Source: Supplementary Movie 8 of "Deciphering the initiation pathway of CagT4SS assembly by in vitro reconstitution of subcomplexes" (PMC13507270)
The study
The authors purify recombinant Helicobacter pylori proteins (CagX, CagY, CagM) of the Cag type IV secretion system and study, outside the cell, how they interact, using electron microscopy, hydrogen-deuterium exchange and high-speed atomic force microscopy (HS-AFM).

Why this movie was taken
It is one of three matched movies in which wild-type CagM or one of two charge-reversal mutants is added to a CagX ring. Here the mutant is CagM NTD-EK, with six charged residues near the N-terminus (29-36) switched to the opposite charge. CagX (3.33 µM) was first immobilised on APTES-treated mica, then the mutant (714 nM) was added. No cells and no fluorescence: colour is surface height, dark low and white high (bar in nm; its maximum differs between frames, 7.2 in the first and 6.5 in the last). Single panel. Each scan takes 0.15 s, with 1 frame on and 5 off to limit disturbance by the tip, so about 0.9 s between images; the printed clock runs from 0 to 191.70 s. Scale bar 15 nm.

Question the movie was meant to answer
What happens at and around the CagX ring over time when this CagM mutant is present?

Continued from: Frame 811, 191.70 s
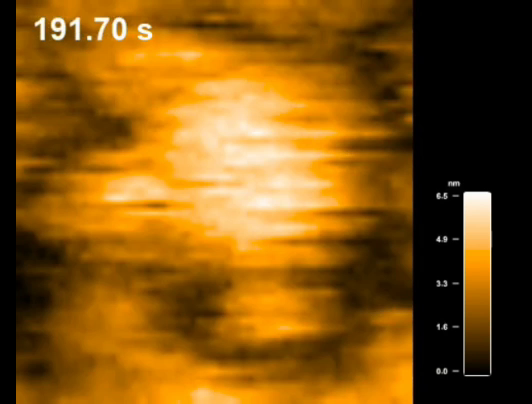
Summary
CagX, a structural protein of the *H. pylori* Cag secretion machine, assembles with partners such as CagM into envelope-spanning rings. Here a CagX ring on mica meets CagM NTD-EK, whose charge reversal could weaken docking. The ring begins with a lumpy 5-7 nm wall around an open lumen (0 s). Its tall part contracts from about 26 to 22 nm across by 20-35 s, widens to 28-29 nm at 48-62 s, and later shrinks and regrows twice more.

Extra mass sits on the left and upper walls at 48.6-62.1 s and is shed from both by 63.9 s. The upper site is tall again at 104.4-121.5 s, and the left wall at 143.1-156.6 s and once more at 162.9 s. The lumen is open until about 43 s, fills and reopens repeatedly, and is mostly filled after about 142 s. At 181.8 s the left wall parts, and from 185.4 s the lower-left part of the ring is gone from its place. What remains rounds up 4-5 nm away, about 21-22 nm across, and ends filled beside a new left-hand patch (191.7 s). Weak mutant binding or CagX flexibility could cause these changes.

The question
The movie answers partly. With the mutant present, the CagX ring persists to the end, altered, while contacts come and go within seconds to about 17 s and no complete outer layer forms. The frames at 29.7 s (compact), 62.1 s (widest) and 63.9 s (compact again) show this reversibility; 191.7 s shows no surrounding layer.

The frames do not show whether the mutant binds. Height cannot distinguish CagM NTD-EK from CagX, and tip contact may add streaks. In the matched wild-type movie the ring is broader, about 38 nm against 32-33 nm across at 3.5 nm height, and its lumen stays open in nearly every scan over 53 s. That difference fits poorer docking by the mutant, but the wild-type ring is already broad in its first scan and each movie shows one ring. In the study's CagX-only movie, scanned continuously, a ring of about 18-19 nm opens within about 4 s, so wall gaps need no CagM. Replicate rings are needed to show that charge reversal weakens docking.

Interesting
1. Height is unevenly placed: the lower wall is tall most often, the upper and left walls only in episodes, and the right wall least. The ring may have unequal binding sites, an incomplete interface or uneven attachment to mica. The pattern is fairly certain, its cause is not. Rotating the scan direction and mapping contacts on many rings, with and without CagM, would test this.

2. The walls do not trade height as a tilting ring would. Single exchanges occur (the lower wall gains as the upper mass leaves, 121.5-123.3 s), but overall opposite walls rise and fall slightly together, and sometimes the whole body rises while the surface around it does not (105.3, 148.5 s). Protein briefly lying over the ring, or unstable tip contact, is as likely as tilting. CagX-only rings at the same intermittent scanning and lower tip force would test it.

3. The lumen fills progressively: its lowest point lies below 4.5 nm in nearly all scans before 43 s but in only about a fifth after 142 s. CagX segments may fold inward, or mutant may lie over the ring. The trend is fairly certain, the cause unknown. The open lumen with wild-type CagM makes it worth repeating with CagX truncations and a height-tagged CagM, varying mutant concentration and scan number separately.

